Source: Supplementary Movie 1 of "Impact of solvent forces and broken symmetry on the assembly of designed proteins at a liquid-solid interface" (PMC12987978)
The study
The authors use high-speed atomic force microscopy (AFM), machine learning and Monte Carlo simulations to study how computer-designed protein nanorods arrange on two kinds of mica, muscovite and fluorophlogopite, which share the same potassium sublattice.

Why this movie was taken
It is the muscovite recording. No cells are present: purified DHR10-mica18 rods (design size 3.6 × 20 nm) in Tris buffer with 3 M KCl are dropped on freshly cleaved mica at room temperature and imaged in liquid at once, without labels. Panels: A, AFM data (colour scale not given); B, machine-learning semantic segmentation; C, machine-recognized rod centers, green dots on black; D, small inset at top right, Fourier transform (FFT) of the rod centers, which reports regular spacing. Scan size 200 nm. The printed clock runs from 0 to 11 min 36 s; the paper's figure from this movie gives times up to 940.54 s, so the clock may not be exact. The microscope lost track during the experiment, leaving a gap in the data.

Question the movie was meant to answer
How do the rods move and arrange on muscovite over time, and how much order, if any, do they reach?

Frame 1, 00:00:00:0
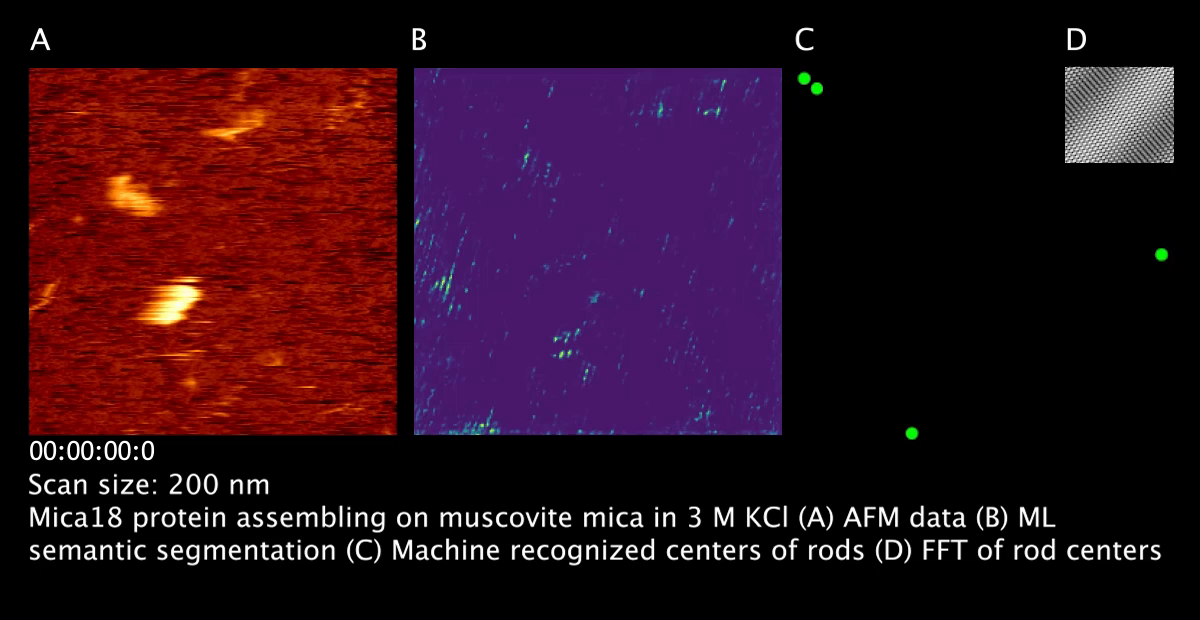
The system is a designed protein adsorbing from solution onto a crystal. Each DHR10-mica18 rod is a stiff stack of helical repeats. From earlier design work, one face carries regularly spaced carboxylates meant to match the potassium sublattice of mica, so K⁺ can bridge the acidic protein to the negatively charged mineral. In 3 M KCl, screening and ion bridging should favour adsorption and let rods pack closely. Order then depends on the lattice biasing rod direction, crowding aligning neighbours side by side, and binding weak enough for rods to move and correct their positions. Muscovite and fluorophlogopite share the potassium sublattice, so comparing them asks whether that match alone sets the order.

At clock zero the muscovite is still almost bare. A few tall, irregular patches, the largest roughly 30 nm across, are probably clumps of protein, though contaminants are possible. The thin streaks could be rods moving faster than the tip scans, or noise, so bare-looking areas need not be free of protein. The segmentation finds only faint scattered specks, and the four assigned centers lie near the scan edges, away from the large patches, so they may be false calls. The regular FFT texture is interference from so few points; no ordered array has formed.

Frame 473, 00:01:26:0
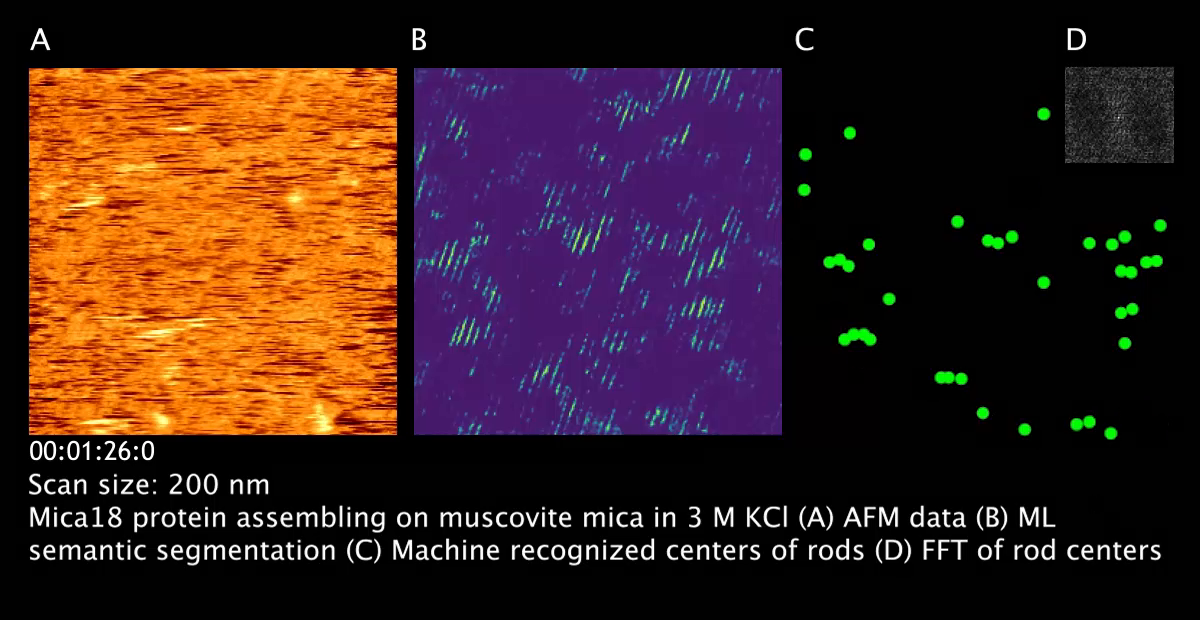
Rods seem to take up one direction on the muscovite before they hold any position. Within the first minute the AFM data themselves gain a faint stripe about 5 nm apart, somewhat wider than the 3.6 nm design width, leaning roughly 20° and without a counterpart at the mirrored lean. The segmentation finds almost nothing for most of that minute. At about 58 s it picks out two short parallel groups that coincide with faint, smooth patches in the AFM data, and by 86 s roughly thirty centers are scattered over the scan, in small side-by-side groups that nearly all share this lean. Because the AFM shows the same direction, the tilt is not just one the network was trained on, and probably reflects lattice-guided binding.

Positions turn over fast. Scans follow each other about every 1.3 s on the clock, and one barely matches the next, so rods probably bind only briefly or slide. Some turnover is detection, since between 60 and 90 s the centers swing between a handful and about forty, largely following AFM contrast. The large clumps shifted and left their first positions, suggesting weak attachment or drift. The surface looks taller overall after 58 s, but a height-scale change could do that. The diffuse FFT shows no long-range positional order.

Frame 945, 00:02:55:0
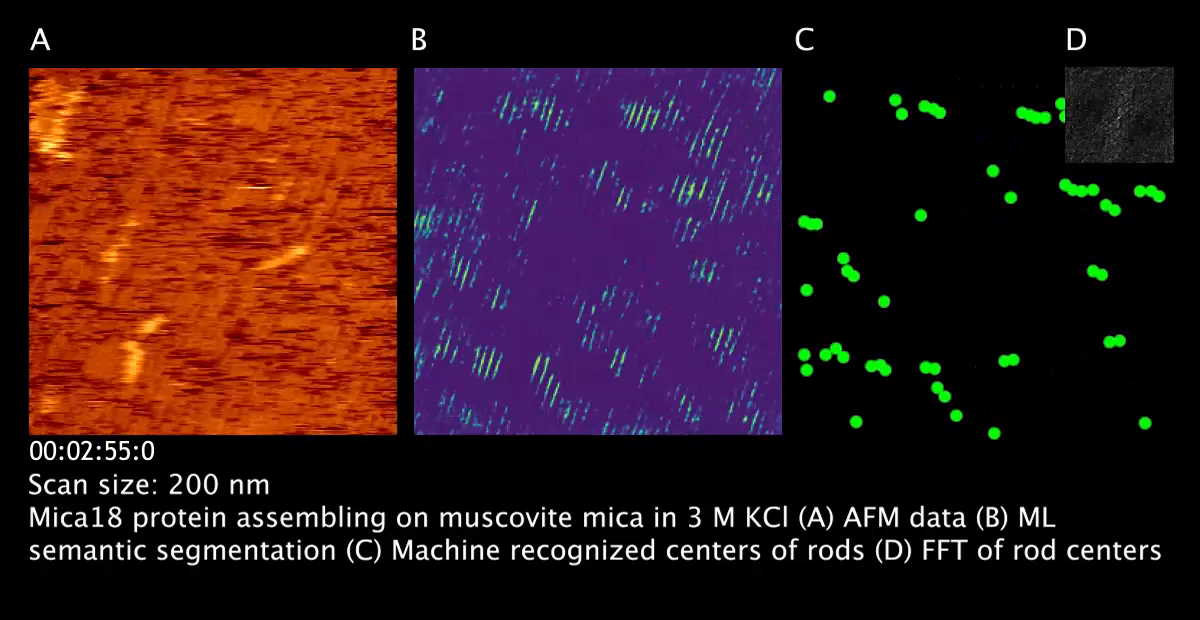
Rods on muscovite mostly still change places from one scan to the next, but a few now stay long enough for the tip to resolve them as patches, still without long-range order. Streaky texture gives way to smoother islands, some finely striped. One patch with stripes about 5 nm apart stays in the same spot through the scans from about 131 to 145 s, then fades, while the rest of the surface matches little better than chance between scans. Longer-lived groups fit side-by-side packing, which holds rods better than lattice contact alone. Recognized centers rise gradually from around thirty to around fifty, with brief swings above eighty, partly better recognition in brighter scans.

Every recognized group keeps the shared lean. Some groups, first clear at 131 s, descend steeply in a staircase, but each rod in them still leans the same way, so neighbours are offset lengthwise and not turned. The AFM stripes show no second lean either, so one direction seems to dominate already.

Tall features roughly 20-30 nm long, pointing in various directions, come and go between scans from 145 s. They may be rods or small bundles loosely held above the first layer. The FFT shows no sharp spots.

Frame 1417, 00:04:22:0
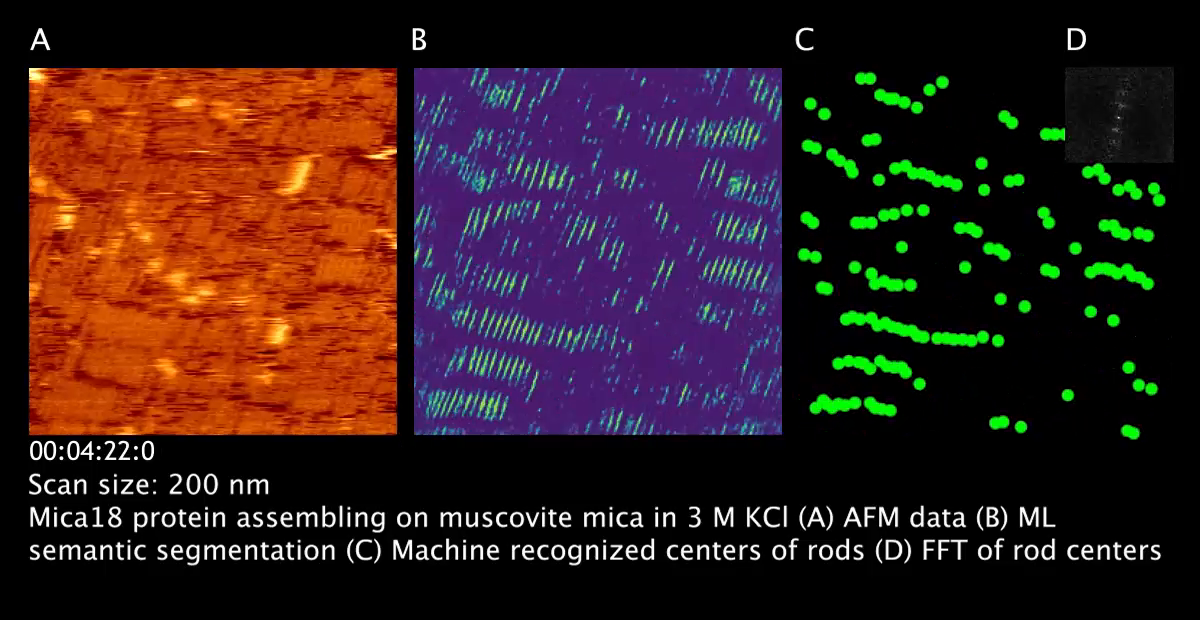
The rods on muscovite are now packing into layers: they lie side by side in rows, and the rows stack end to end, like a two-dimensional smectic liquid crystal. Aligned rods crowd the surface before they layer. From about 3:02 to 3:10 the brighter scans already hold well over a hundred recognized rods in short, wavy rows without regular spacing. The count then drops to about ten by 3:22 as AFM contrast falls, so that loss is probably failed recognition. At 3:58, and again at 4:07, long, gently curved rows about one rod length (roughly 21-22 nm) apart appear, and the FFT gains a column of evenly spaced spots, the first clear sign of periodic layering. The AFM data begin to show the same spacing.

Successive scans also start to match each other, which they hardly did before. Probably mobile rods slowed as they packed, enough to be resolved. Excluded volume could drive this, since aligned layers give rods more room to move.

The order is fragile or unevenly detected: the longest rows at 3:58 and 4:07 are shorter or missing in the very next scans, and by 4:22 they are still broken, although drift may have moved them. The FFT spots persist, and smooth islands remain in the AFM data.

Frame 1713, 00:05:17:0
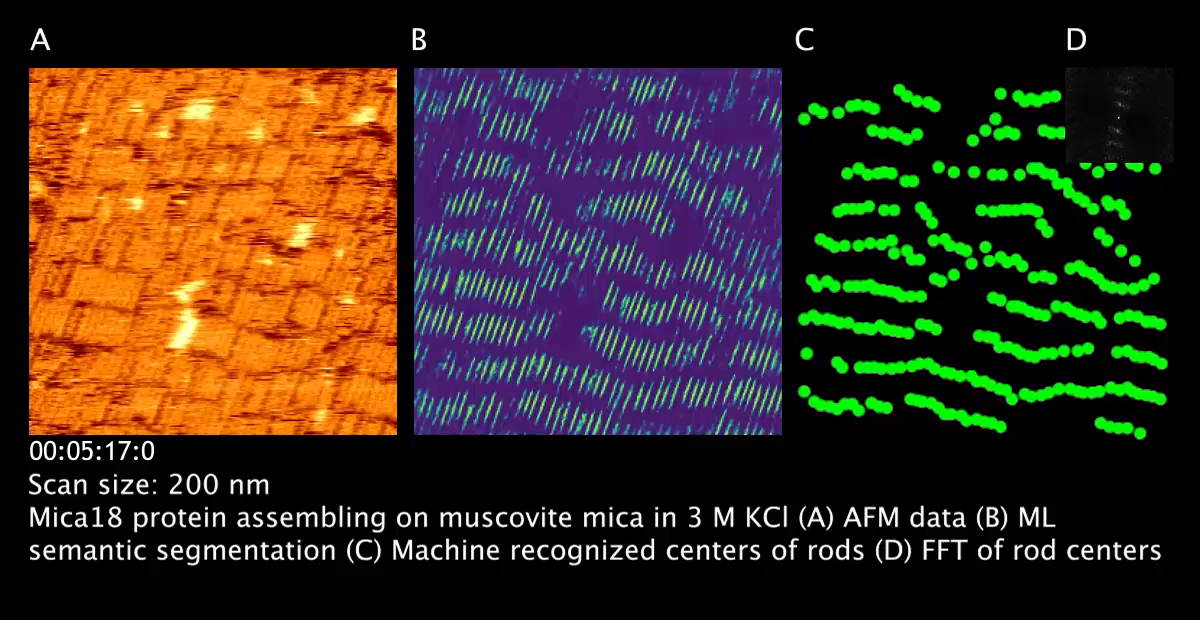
The rods on muscovite are extending their layering across nearly the whole scan, and the layers are becoming more continuous. By 5:17 recognized centers have risen to roughly 250, and the lower rows run almost edge to edge at about 21-22 nm spacing. The raw AFM now shows the same tiling, with striped blocks separated by dark gaps. Nearly all rods keep the one tilt seen since the first groups, so order is being gained in position and not in direction.

Growth was uneven: at 4:40 the middle emptied of centers while the AFM surface stayed smooth, so recognition probably failed there. The fragility suggested earlier may therefore be partly a detection problem.

Order remains smectic-like rather than crystalline. Rows bend, step and meet out of register in the upper middle, and the FFT spots are smeared sideways. Neighbouring rods probably slip lengthwise with little penalty. A tall rod-shaped feature, seemingly the same one throughout, moves until about 4:58, then stays nearly in place, and drift has eased with it, so successive scans now match clearly. The feature overlies one remaining gap and may hide rods below.

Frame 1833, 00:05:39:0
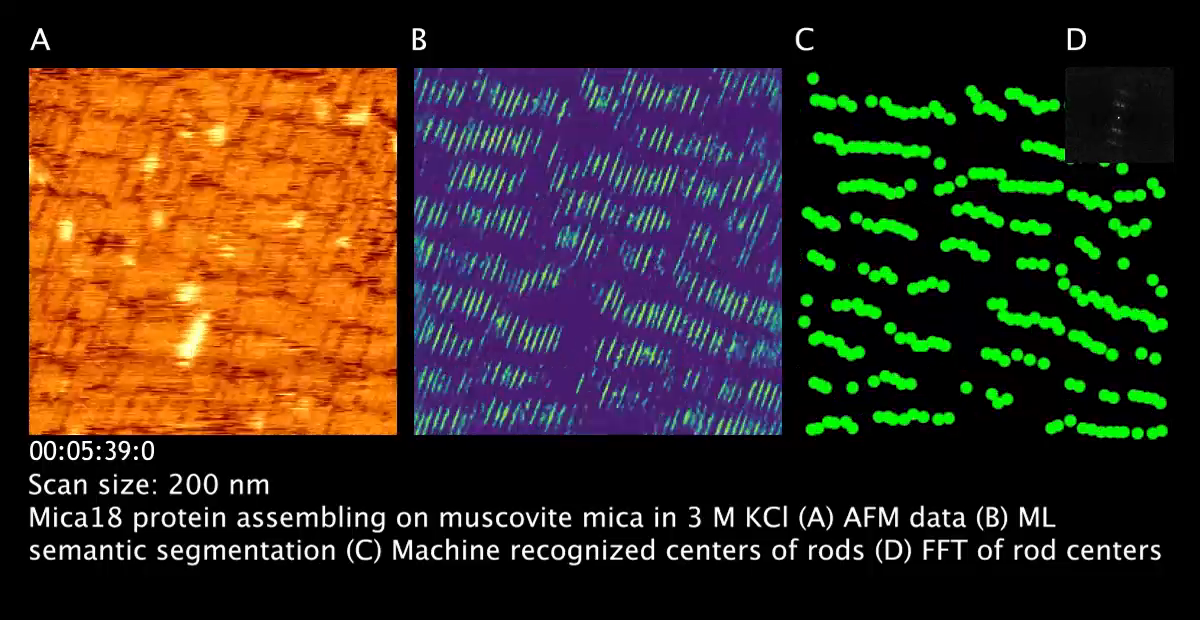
The rods on muscovite have stopped gaining order and are holding a restless, smectic-like layer. The roughly 21 nm layering and shared tilt persist, and so do the smeared FFT spots, but row continuity rises and falls. By 5:24 long rows cross much of the upper half. By 5:39 many lower rows are short segments offset along the rod axis, while some upper-left rows are more continuous than at 5:17.

The tall rod-shaped feature stays almost fixed, so drift explains little of this. Rods or small blocks are probably sliding lengthwise, which fits a weak penalty for slipping out of register; exchange with solution is also possible. Part of the change is detection: centers vanish mid-scan at 5:28, when the AFM height contrast shifts, and the blocks look blurrier at 5:39. The patchy losses therefore don't show that the layer is melting. The recognition gap stays with the tall feature, supporting the idea that it hides rods below.

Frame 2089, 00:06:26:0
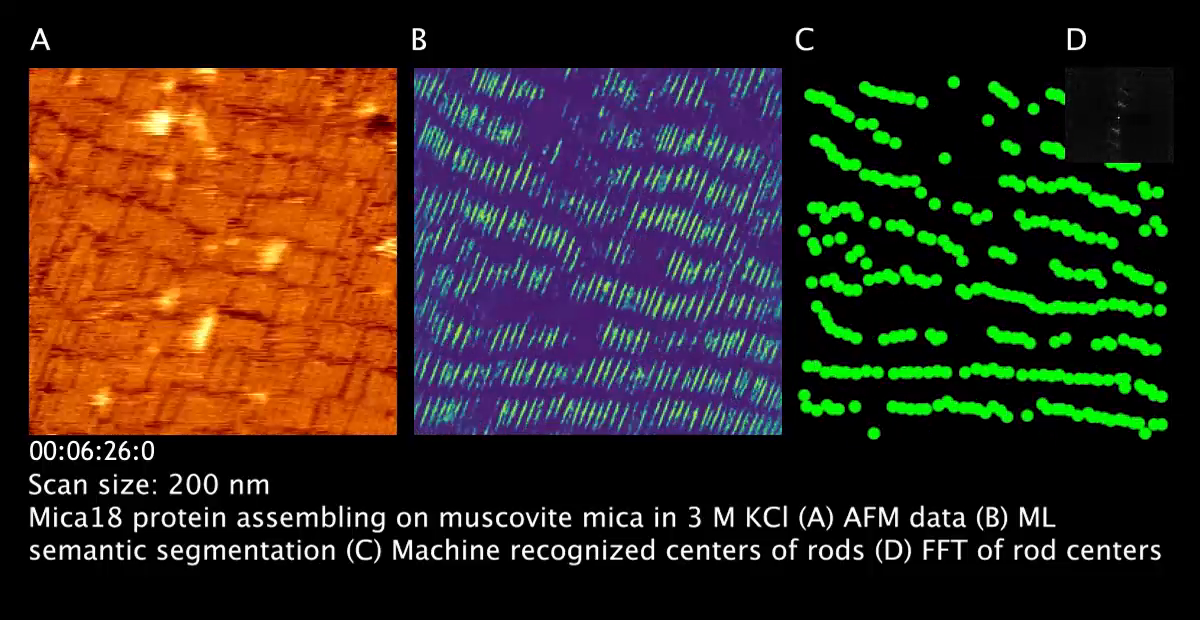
The rod layer keeps rearranging without losing its smectic-like character, then shows its longest, smoothest layers of this interval. From 5:47 to 6:18 rows repeatedly break into short, offset segments, yet the shared tilt and layer spacing survive. By 6:26 the two lowest rows run almost edge to edge, and the AFM data show sharper dark seams between blocks.

Much of that gain is recovery of recognition. At about 6:20 the AFM view blurs and recognized centers fall to roughly 120, then climb to about 250 by 6:24, within a few scans, too fast for wholesale reassembly. Counting all rows, the layers are no better in register at 6:26 than before the dip, so the long lower rows are a local gain, perhaps from small lengthwise slips that brought blocks back into line, and lasting improvement is unproven.

The layers still bend: upper rows slope while lower ones run straighter, and broken pieces fill the left-middle zone where they meet, possibly a dislocation-like defect. The FFT spots remain smeared, so the order is still not crystalline.

The persistent tall feature, about one rod long, lies roughly parallel to the layer, suggesting a second-layer rod aligned by those below. Other tall features come and go, probably held more loosely.

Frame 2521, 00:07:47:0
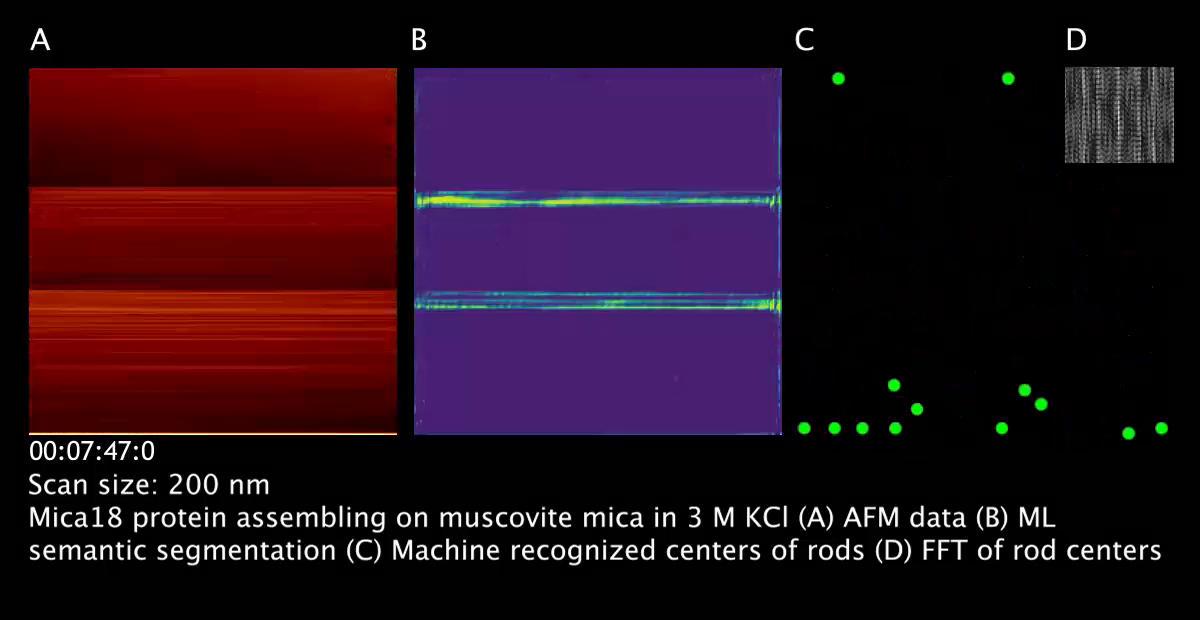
The rod layer starts to gain registry slowly before the microscope loses it. The long lower rows seen at 6:26 are broken again by 6:40, so that local gain did not last. From about 6:50, however, the layering strengthens both in the centers and in the AFM seams, although fewer rods are recognized than at 6:26, so better counting cannot explain it. Continuity is best around 7:19. The roughly 21 nm spacing, shared tilt and smeared FFT spots persist through 7:34. Small blocks are probably slipping lengthwise into better line, with imaging quality adding to the swings.

From 6:53 recognized rows are often interrupted along a central strip wider than the tall rod-like feature can cover. AFM still shows blocks and seams there, so rods probably remain, less well aligned or less well recognized. Small tall features beside that rod, near the lower left and in the upper part also settle at fixed spots by about 7:30, so more of the overlying protein is firmly held than I suggested.

Centers thin at 7:45, in a dim but readable scan. At 7:47 the scan shows only horizontal bands. Its dozen or so centers and striped FFT are false: tracking failed, and nothing here shows rods desorbing or melting.

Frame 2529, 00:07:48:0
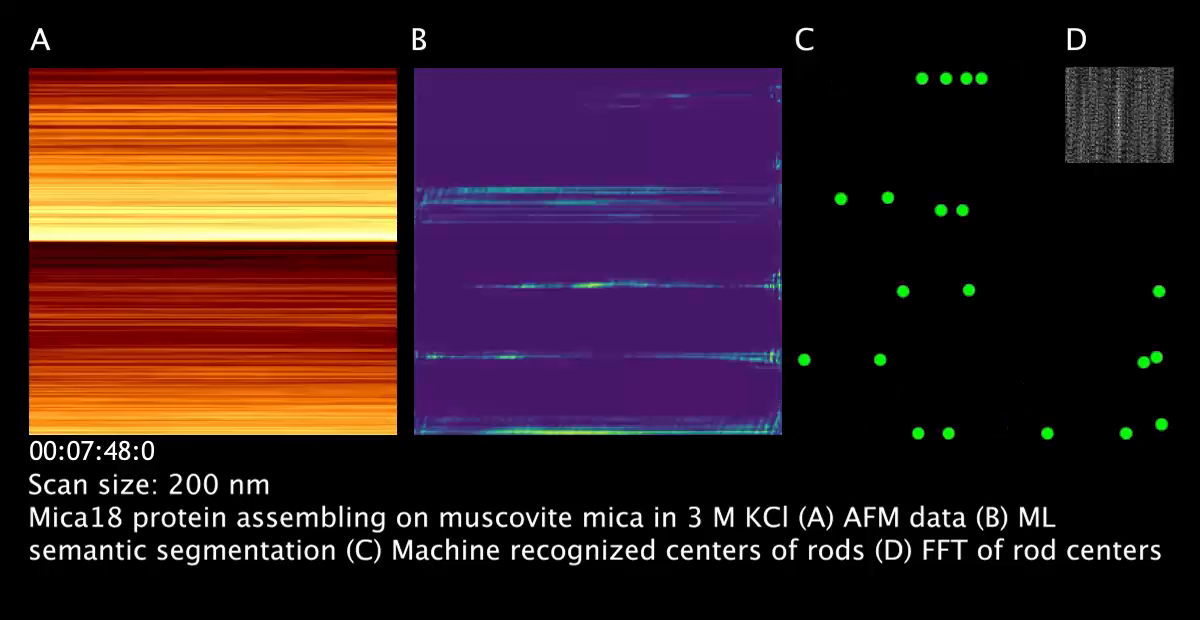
The rod layer is still out of view, so its state on the muscovite is unknown in this interval. Height is nearly uniform along each scan line but jumps between lines, with one abrupt reset mid-scan. No rod, block or seam is visible, so the tip probably isn't following the surface. The roughly twenty assigned centers lie along these band edges and, like the striped FFT, carry no information about packing.

Nothing suggests that the rods left. In unchanged 3 M KCl the layer would probably keep fluctuating as before, although a tip pressing on the surface could disturb rods locally. The clock's step of about 1 s is its usual step from one scan to the next, so it gives no sign of lost time, though it could not show a pause if recording stopped. If imaging resumes, a change in order could reflect unseen rearrangement, tip damage or a different patch of mica, and shouldn't be read as a sudden transition.

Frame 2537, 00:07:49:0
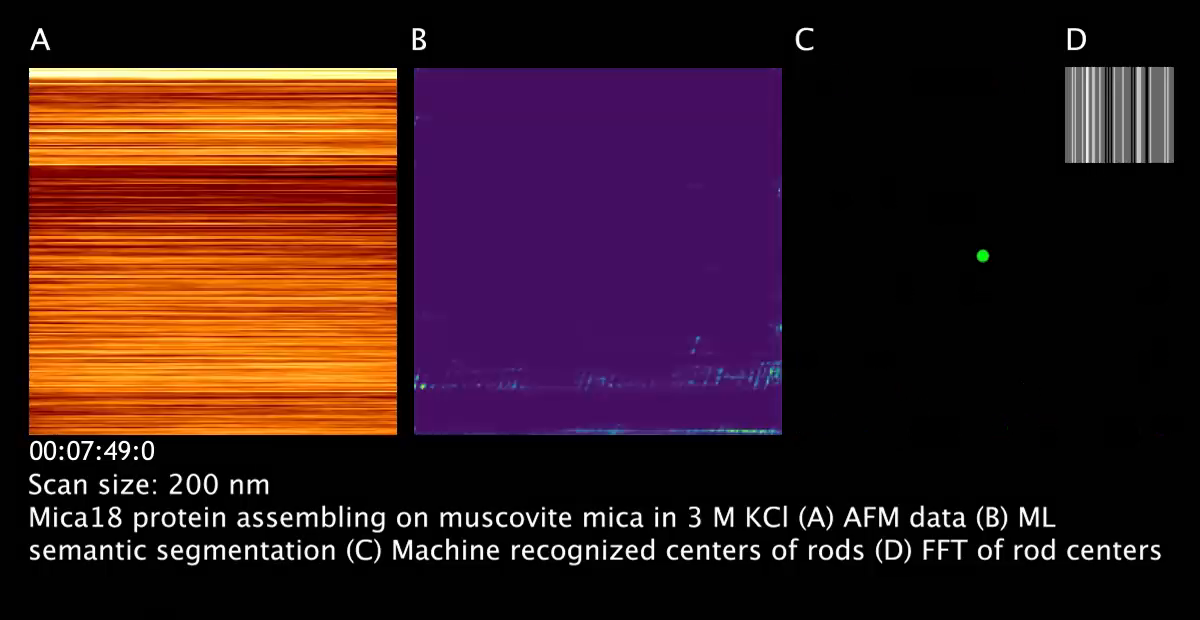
The rod layer on muscovite is still hidden, so this interval says nothing new about its order. The AFM data again show only line-by-line height jumps, with no rod, block or seam, so the tip is probably still not following the protein surface. The fall from roughly twenty recognized centers to one is not desorption: the earlier centers were false, and this one has no visible rod beneath it. A single point has no spacing to measure, so the striped FFT carries no packing information.

Near the lower edge, the network still draws faint, short slanted marks where the AFM shows only horizontal bands. It can therefore produce rod-like texture from noise, a reminder to trust alignment only where the AFM shows it too.

The rods probably continue their lengthwise fluctuations unseen.

